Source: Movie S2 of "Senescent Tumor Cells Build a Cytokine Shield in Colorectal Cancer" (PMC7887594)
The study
The authors use human colorectal cancer tissue, cultured cells and mice to ask how senescent tumor cells affect immune cells. One factor they study is the chemokine CXCL12, whose receptor on T cells is CXCR4.

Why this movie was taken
It tests T cell movement when the CXCL12 comes from cells rather than from added recombinant protein. Jurkat T cells (a human T cell line) were loaded into the fibronectin-coated central observation channel of an ibidi µ-Slide chemotaxis chamber. SW480 human colon cancer cells overexpressing CXCL12 provide the gradient. Single grey panel, unstained live imaging with no fluorescent marker. The wedge above marks CXCL12 concentration rising from left to right; the label at right marks the side of the CXCL12-expressing cells. Two vertical black lines divide the field into three zones; their exact basis is not stated. The scale below marks 800 µm across the field. Recorded for 8 h; frame interval not stated and no clock is printed.

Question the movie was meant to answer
How do T cells move and distribute in a gradient made by CXCL12-expressing cells, and does this differ with distance from those cells?

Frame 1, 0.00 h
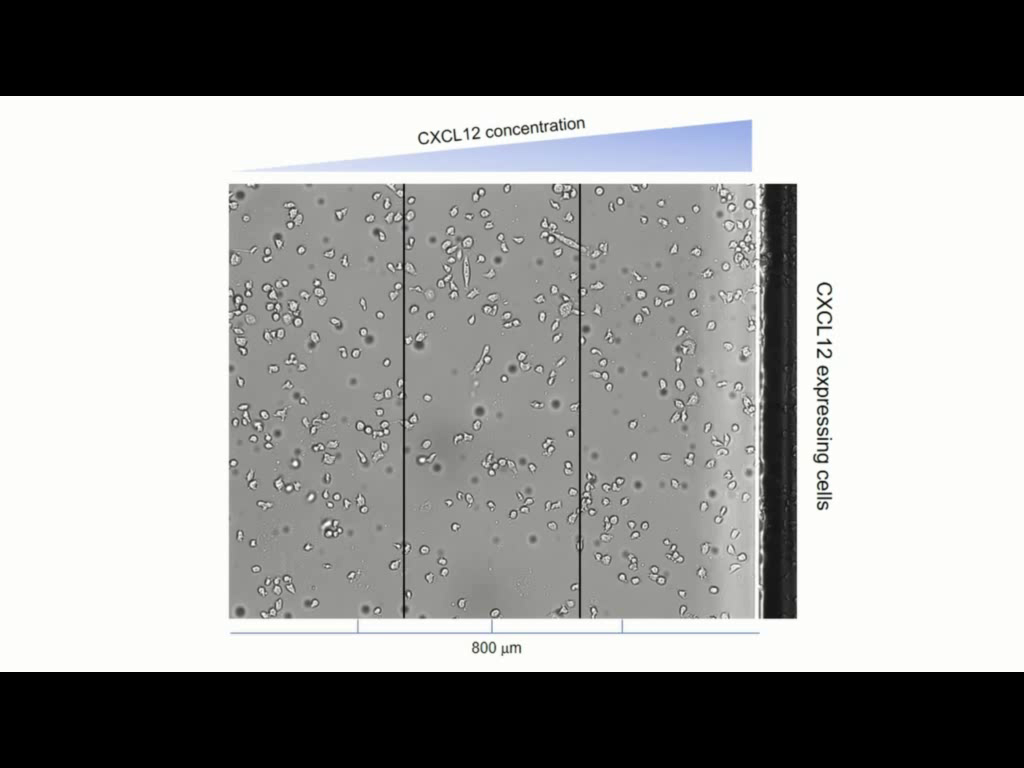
Jurkat T cells sit on fibronectin in a narrow channel, flanked on one side by SW480 cancer cells that secrete CXCL12. In other work, CXCL12 binding to CXCR4 signals through Gi to Rac and PI3K, driving actin-rich protrusion at the front, while myosin contracts the rear and integrins such as VLA-4 and VLA-5 grip fibronectin. A T cell that senses more ligand on one side can crawl up the gradient, but T cells exposed to high CXCL12 have also been reported to desensitise, by internalising CXCR4, or even to move away. The experiment asks which behaviour a cell-made gradient produces, and whether it changes with distance from the source. The gradient itself is invisible here; the wedge is only a schematic.

At the start, the T cells occupy all three zones, including the strip beside the source, with no clear accumulation or depletion there. Many are already attached and irregular or tapered, which suggests an active cortex, while others remain round; their long axes share no obvious direction. Dark, blurred cells probably lie out of the focal plane, perhaps not yet attached. A few much longer spindle-shaped cells may be strongly spread Jurkat cells or stray SW480 cells. One frame cannot reveal migration, so this distribution is the baseline.

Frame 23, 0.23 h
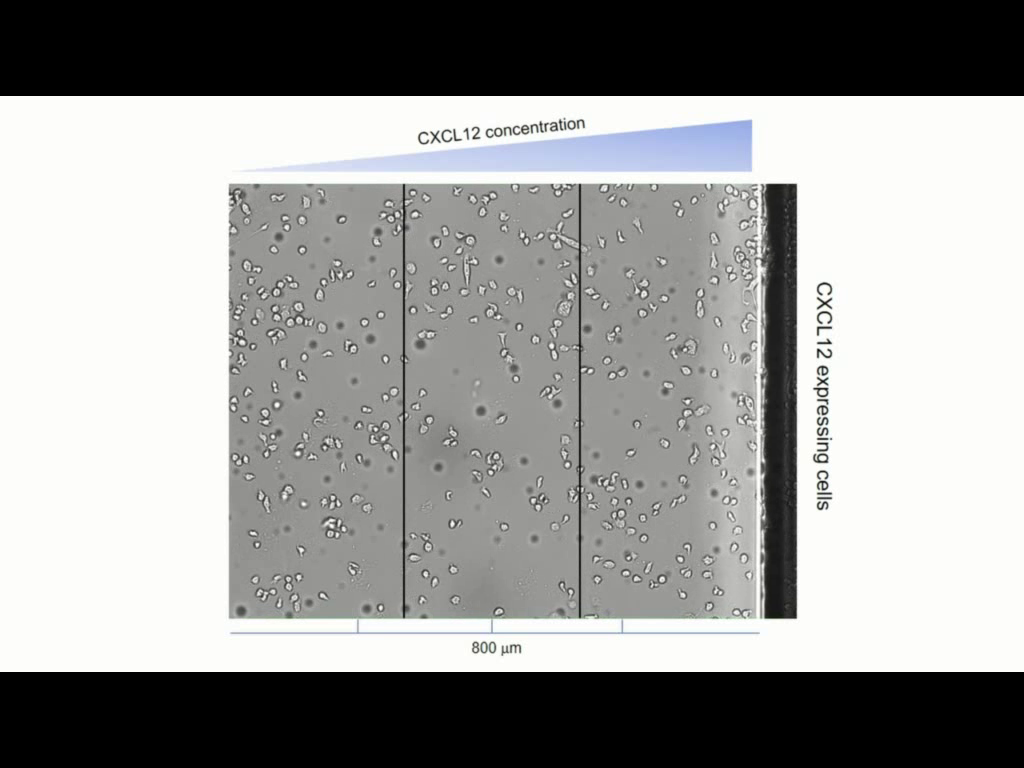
The T cells are already crawling, and even in these first 14 minutes their steps lean slightly toward the SW480 side. Many irregular or tapered cells shift position and change outline in all three zones, including beside the source. This fits cycles of actin-driven protrusion and rear contraction on fibronectin. Cells move at about 2.3 µm/min, but mostly in mixed directions: the net drift is only about 0.3 µm/min toward the source, and no zone clearly fills or empties. Secreted CXCL12 probably needs about an hour to diffuse across the channel, so an early lean would suggest that some gradient already existed before recording. The window is short, so basal motility still explains most of the movement.

Several dark, blurred cells hold their positions while their neighbours move, so free suspension now seems less likely; they may rest on another surface. The long spindle cells near the top and some large, flat cells also stay put, which favours strongly adherent cells, possibly stray SW480, over migrating Jurkat cells.

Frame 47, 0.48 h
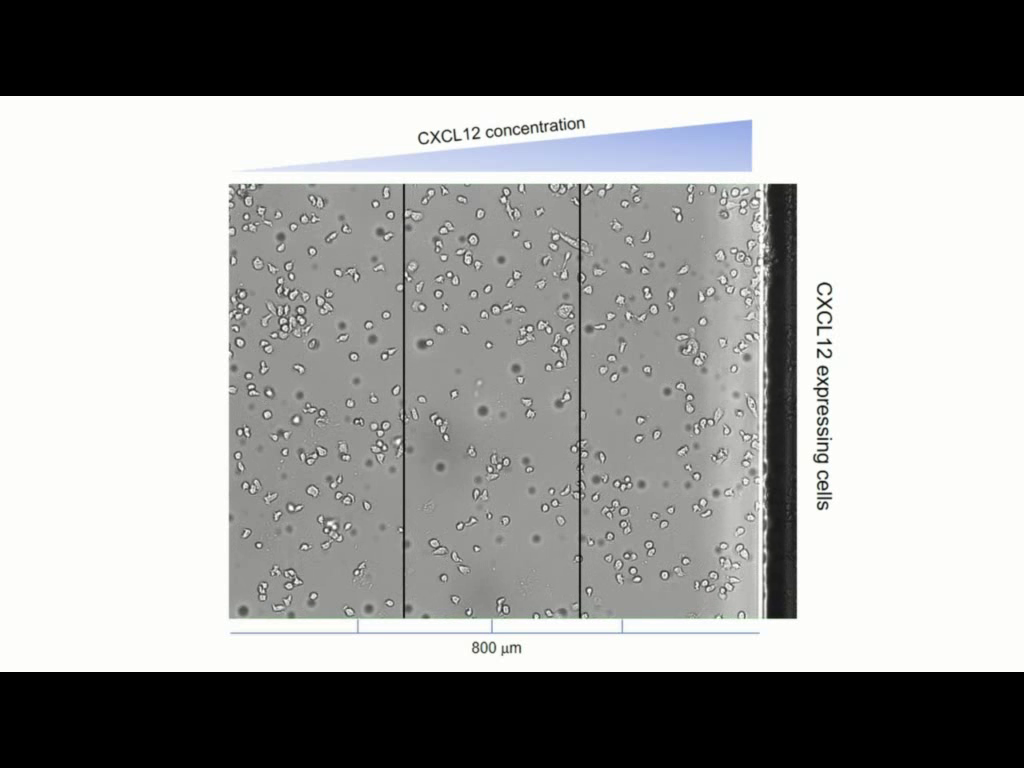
The T cells keep crawling at about 2.4 µm/min, and half an hour in their steps lean more clearly toward the SW480 cells, with a net drift near 0.5 µm/min. Attached cells in all three zones repeatedly extend, round up and change neighbours, and small groups gather and loosen. Each path is still wandering, so this looks like a biased random walk: a cell gains only about 7 µm toward the source in a quarter of an hour, too little to change zone numbers yet. The lean reaches the strip beside the source, so repulsion or trapping is not evident there. CXCL12 sensed through CXCR4 is the likely guide, although the frames do not show the gradient.

In the middle zone, one cell stretches into a long, tail-bearing form, then shortens to a compact shape beside a group of cells, probably as myosin contraction and integrin release free its rear. One of the long spindle cells near the top has lost its elongated form, so not all of these adherent-looking cells hold a fixed shape. The other spindle, the large flat cells and most dark cells remain in place.

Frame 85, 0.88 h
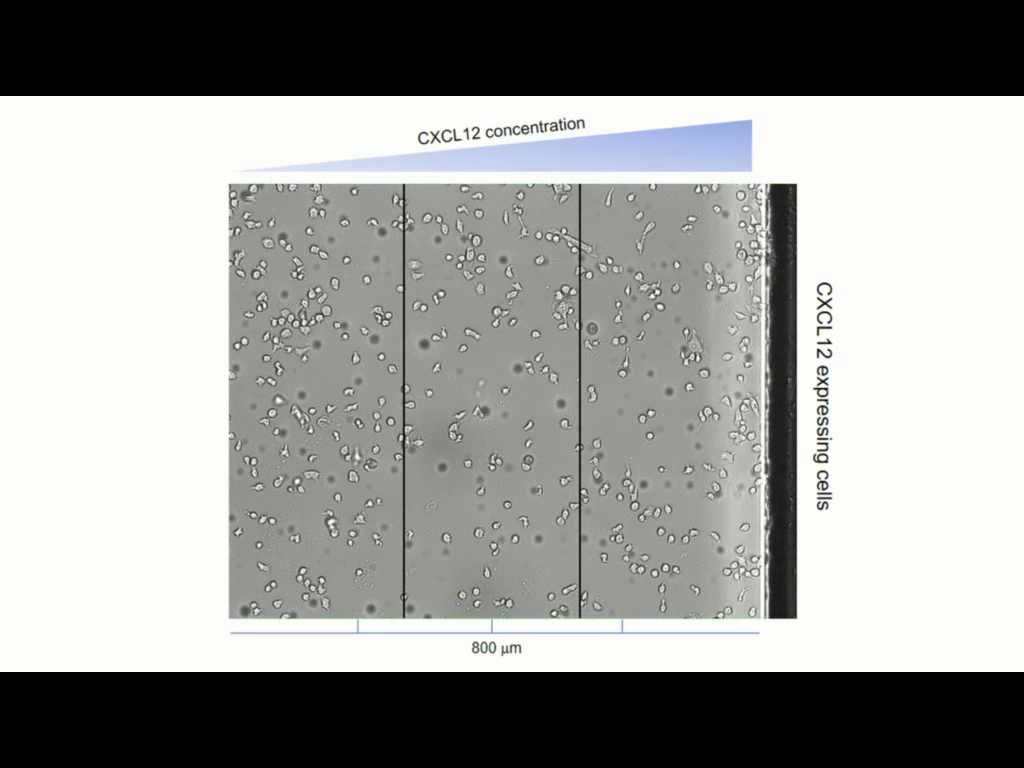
The T cells now drift toward the SW480 cells in every zone. Tapered and rounded cells still exchange places and loose groups reform with different members, but about 70% of short steps gain ground toward the source, at a net rate near 0.6 µm/min within a crawling speed of about 2.4 µm/min. The rate is similar far from and near to the source, which fits a shallow CXCL12 gradient spanning the channel that T cells read through CXCR4; fluid drift fits less well, since dark stationary cells hold their places. T cells beside the source still change shape and crawl, so any CXCR4 desensitisation there has not stopped motility or direction. Zone numbers are almost unchanged, because cells follow one another across the field.

In the near zone, a large granular cell flattens into a broad triangle and stays anchored while small T cells crawl around it. This slow, stable spreading fits strong integrin adhesion, probably by a stray SW480 cell. If so, it could be a local CXCL12 source, although no lasting cluster forms around it. One stationary dark cell at the middle–near boundary now shows a ringed outline, perhaps because it settled toward focus or a T cell passed beneath it.

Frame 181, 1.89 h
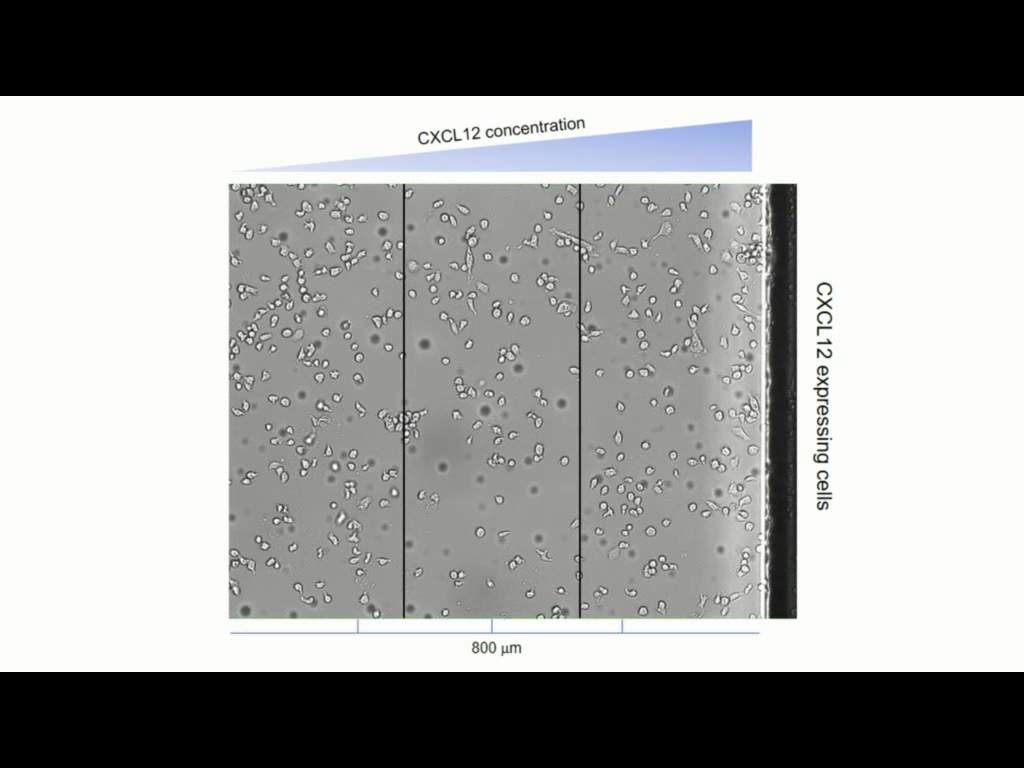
The T cells keep moving up the presumed CXCL12 gradient through this hour, and their number starts to rise. Net drift is about 0.9 µm/min in the far zone and 0.6–0.7 in the middle and near zones, out of a wandering speed of 2–2.6 µm/min. Cells also enter across the outer edge of the far zone, the low-CXCL12 side, and almost none leave there. The near zone gains about a fifth in cell number as the far zone does, so attraction dominates, without a pile-up at the source. Cells there keep alternating between tapered and round shapes.

T cells also gather into a compact group at the boundary between the far and middle zones, tighter than the earlier loose groups. Cell–cell adhesion, perhaps through LFA-1 and ICAM-1, or a local cue could hold it together. The spindle cell that had rounded near the top is elongated again at the same place, so it stayed anchored through the change.

The broad triangular cell in the near zone remains anchored while T cells pass. Ringed outlines come and go over different stationary dark cells, so passing T cells explain them better than cells settling into focus.

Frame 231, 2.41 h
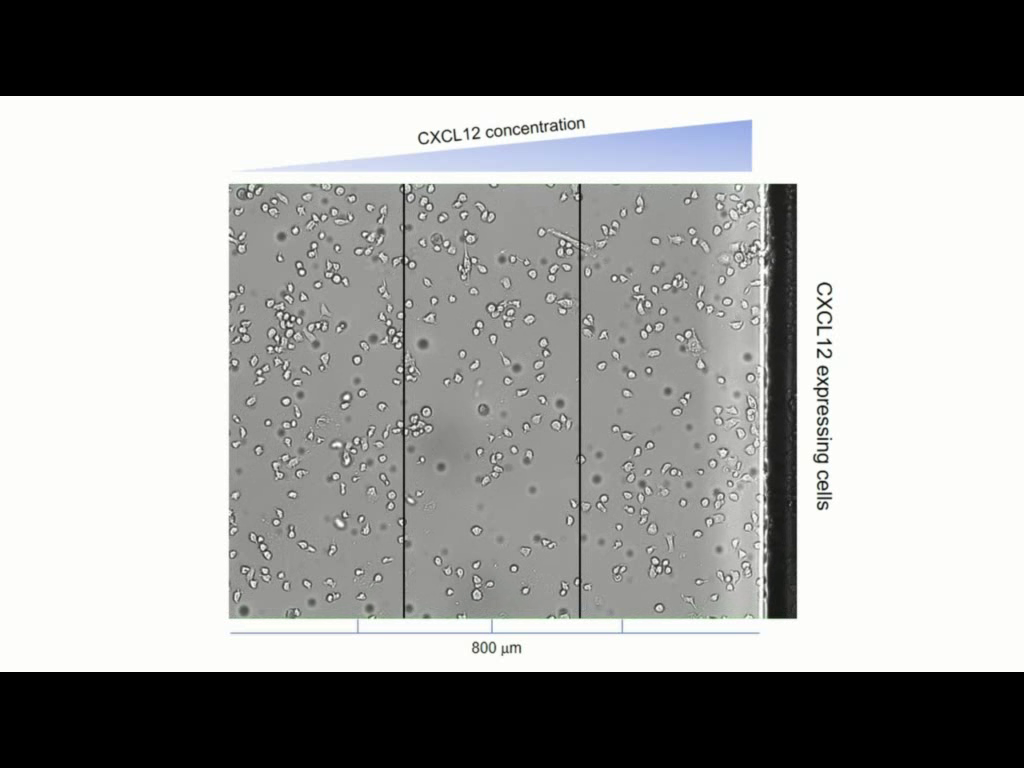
The T cells drift toward the SW480 cells at close to 0.8 µm/min overall, but the drift now fades with closeness to the source: about 1.0 µm/min in the far zone, 0.8 in the middle and 0.45 in the strip beside the source. Cells there still crawl, slightly slower than far ones. A flatter or near-saturating CXCL12 signal, or early CXCR4 desensitisation, could weaken direction there. Cells keep entering from the low-CXCL12 side, and all three zones gain.

The compact group at the far–middle boundary loosens and slides about 20 µm to the source side of that boundary as a smaller cluster, while T cells crowd more loosely higher in the far zone. Weak contacts can therefore hold cells together while the group moves with the general drift, and a fixed local cue becomes less likely.

Individual cells show how quickly they remodel: a fan-shaped cell in the upper near zone loses its broad spread within about ten minutes, and a long-tailed cell in the middle zone thins and then shortens. Both fit actin-driven extension followed by retraction as myosin contracts and adhesions release. The long spindle at the middle–near boundary and the triangular cell stay anchored as T cells pass, further supporting a separate, strongly adherent population, possibly SW480.

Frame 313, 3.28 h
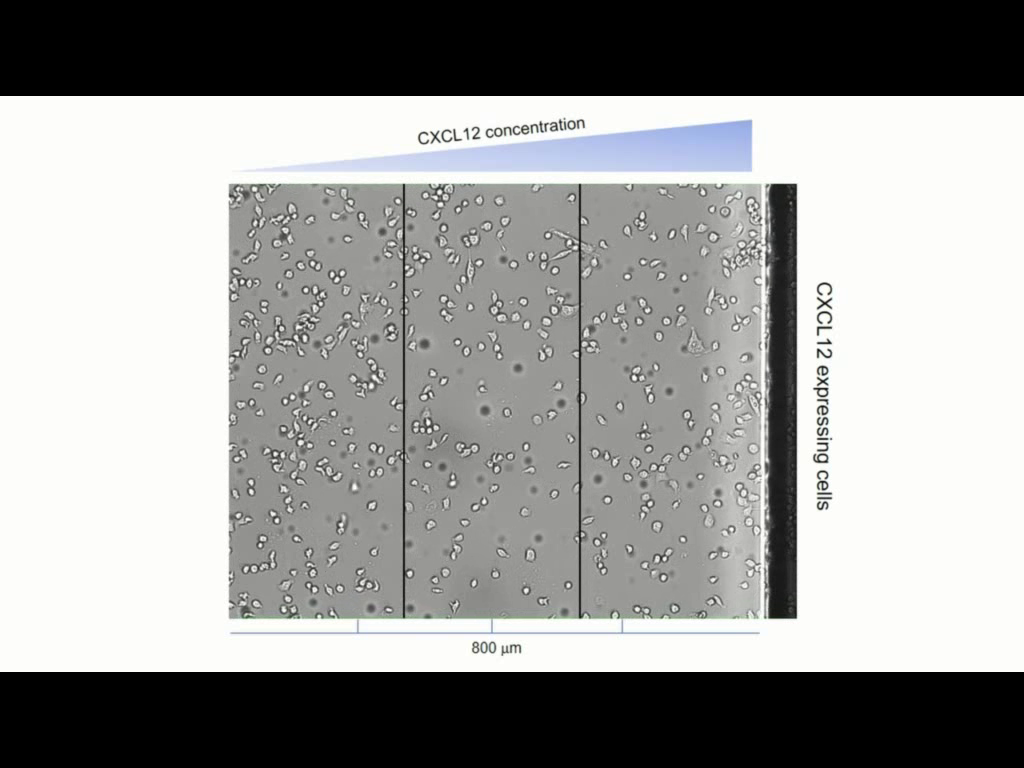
The T cells stream slowly toward the SW480 cells, and their directionality now clearly depends on distance. Far-zone cells advance about 1 µm/min net and middle-zone cells about 0.8, while those beside the source gain only about 0.3. Near-source cells also crawl more slowly, at roughly 1.7 against 2.7 µm/min. Strong ligand close to the source, with saturated or internalised CXCR4, could produce both; a locally flat gradient would explain lost direction but not slowing. In other work on fibronectin, Jurkat cells followed CXCL12 where its average level was low and moved nearly at random where it was high (PMC7231302).

T cells keep entering across the outer edge of the far zone, so numbers rise in every zone and most in the far zone. The lower middle zone stays sparse.

In the lower near zone, a tight group of about four T cells holds together for over 40 minutes, then opens into a looser chain. Contacts can therefore outlast a single shape change yet remain reversible. The triangular cell and the long spindle at the middle–near boundary stay anchored. The ring over a stationary dark cell in the middle zone disappears while that cell stays put, consistent with a T cell lingering there and leaving.

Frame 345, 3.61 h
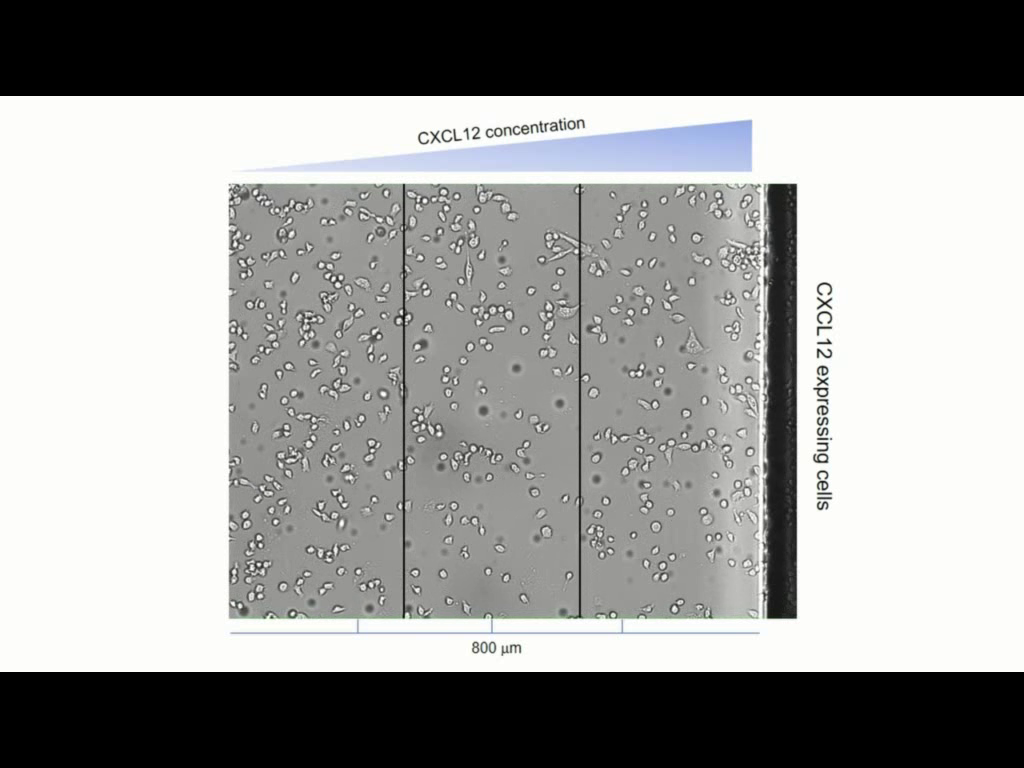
The T cells now behave differently at the two ends of the field. Far-zone cells still advance about 0.9 µm/min toward the SW480 cells and middle-zone cells about 0.6, but those in the strip beside the source show no net direction. They keep changing shape and crawl at about 1.6 µm/min, so they have lost orientation, and some speed, without being immobilised or repelled. Receptor saturation or CXCR4 desensitisation at high CXCL12 would fit; the presumed concentration was not measured. The middle zone fills as cells arrive from the far side.

In the near zone, a loose scatter tightens into a slanting file and then a nearly straight row running toward the source, held for roughly ten minutes or more while its members shift and change shape. The row itself does not visibly advance, so following is only one explanation; transient cell–cell adhesion or an unseen track on the fibronectin are equally plausible. A smaller chain gathers at a similar level in the middle zone.

A small tight group in the near zone persists beside freely moving neighbours, showing that contact stability varies locally. The triangular cell remains anchored as an elongated T cell passes its tip.

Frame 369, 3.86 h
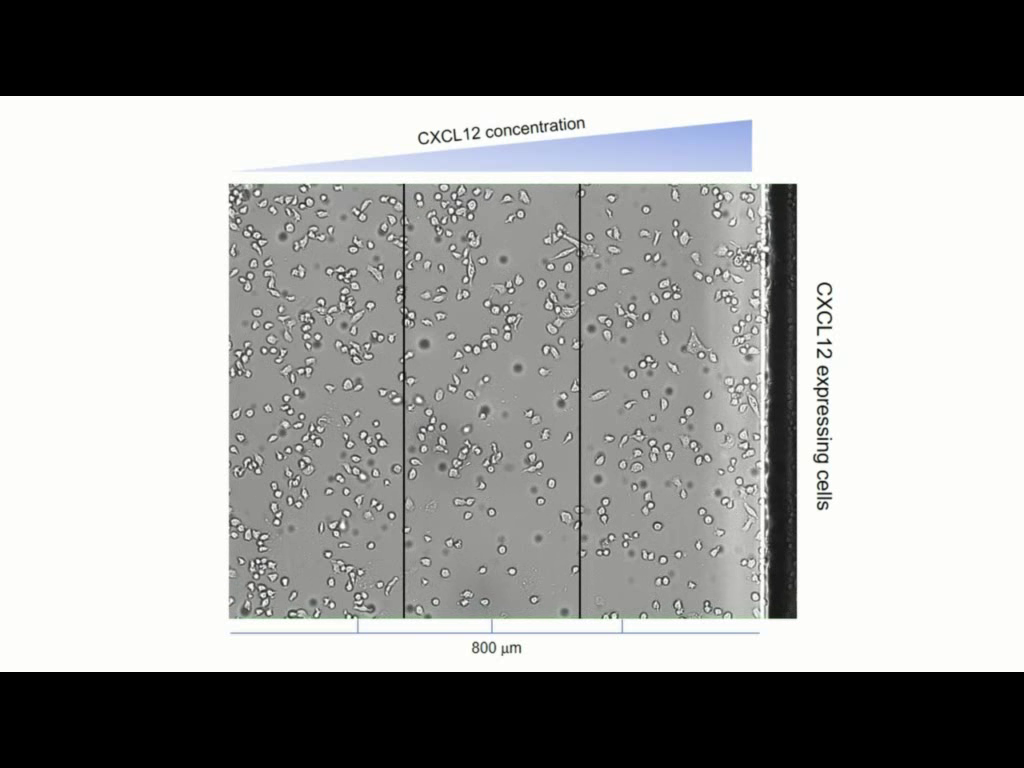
The T cells far from the source keep gaining ground toward it at about 0.9 µm/min and those in the middle zone at about 0.6, while cells beside the source still show almost no net direction. Numbers rise in the far and middle zones but hold level in the near zone. Arriving cells therefore lose momentum before reaching the source, consistent with weakened gradient sensing where CXCL12 is presumably highest, although crowding or a flat gradient near the channel edge could contribute.

Near the source, the aligned T cells return to loose spacing. The row holds for about five more minutes, fragments by 3.74 h and is a scatter by 3.86 h. Its members separate in place, which weakens the idea of a lasting track on the fibronectin or sustained following and favours brief contacts between independently moving cells. The middle-zone chain also loosens, as does the small tight group lower in the near zone.

One T cell just inside the near zone elongates roughly along the gradient axis but barely advances over the next few minutes, so shape alone does not show directed migration. The triangular cell stays anchored.

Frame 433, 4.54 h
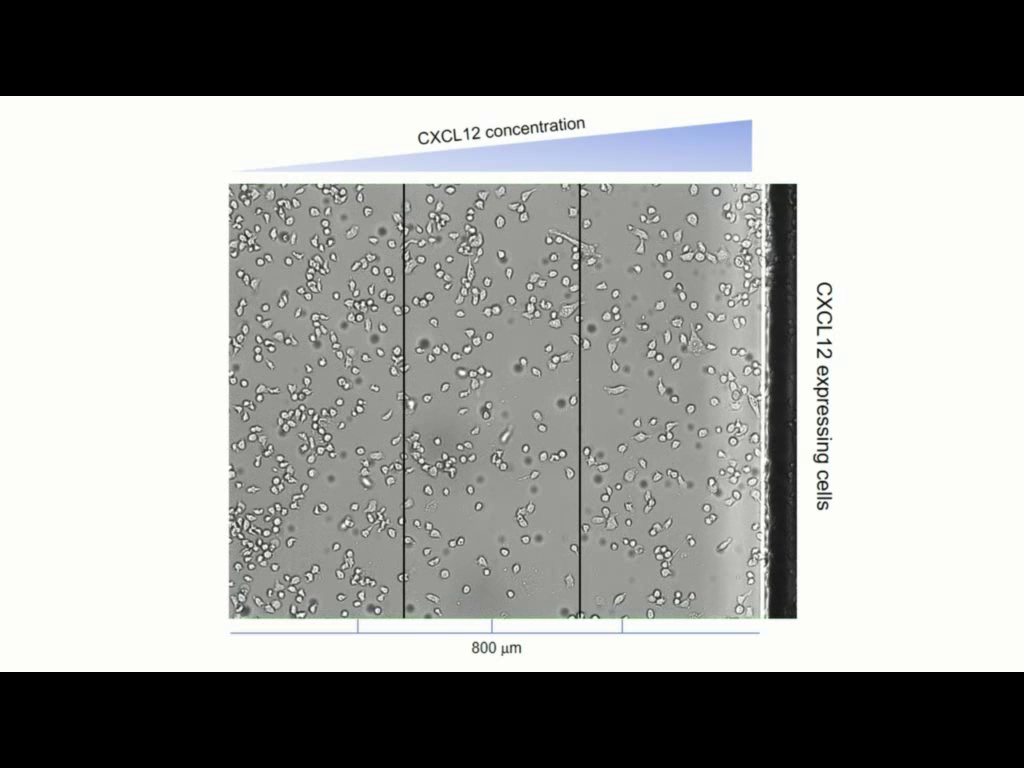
The T cells continue to move up the presumed CXCL12 gradient, strongly in the far zone (about 0.8 µm/min net) and progressively less toward the SW480 cells (0.5 in the middle, about 0.1 beside the source). Because cells enter at the low-CXCL12 edge faster than they cross the field, they accumulate where they come in: the far zone gains about 30 cells in 40 minutes and crowds at its lower outer edge. This crowd is therefore better read as a supply of incoming cells than as flight from the source, since its surroundings drift the other way. Division is far too slow to account for the gain. The strip beside the source stays populated by cells changing shape.

In the middle zone, a loose group near the far boundary stays in place for about 40 minutes while its members shift and change outline. Cells may be exchanging within a locally favourable patch, or repeatedly making weak contacts; a fixed aggregate fits less well. Higher in this zone, a long, tapered cell holds the same position and shape throughout as smaller cells move around it. Such persistence suggests strong adhesion, perhaps by a stray SW480 cell or a stalled Jurkat cell, so elongation alone does not indicate migration. The triangular near-zone cell also stays anchored.

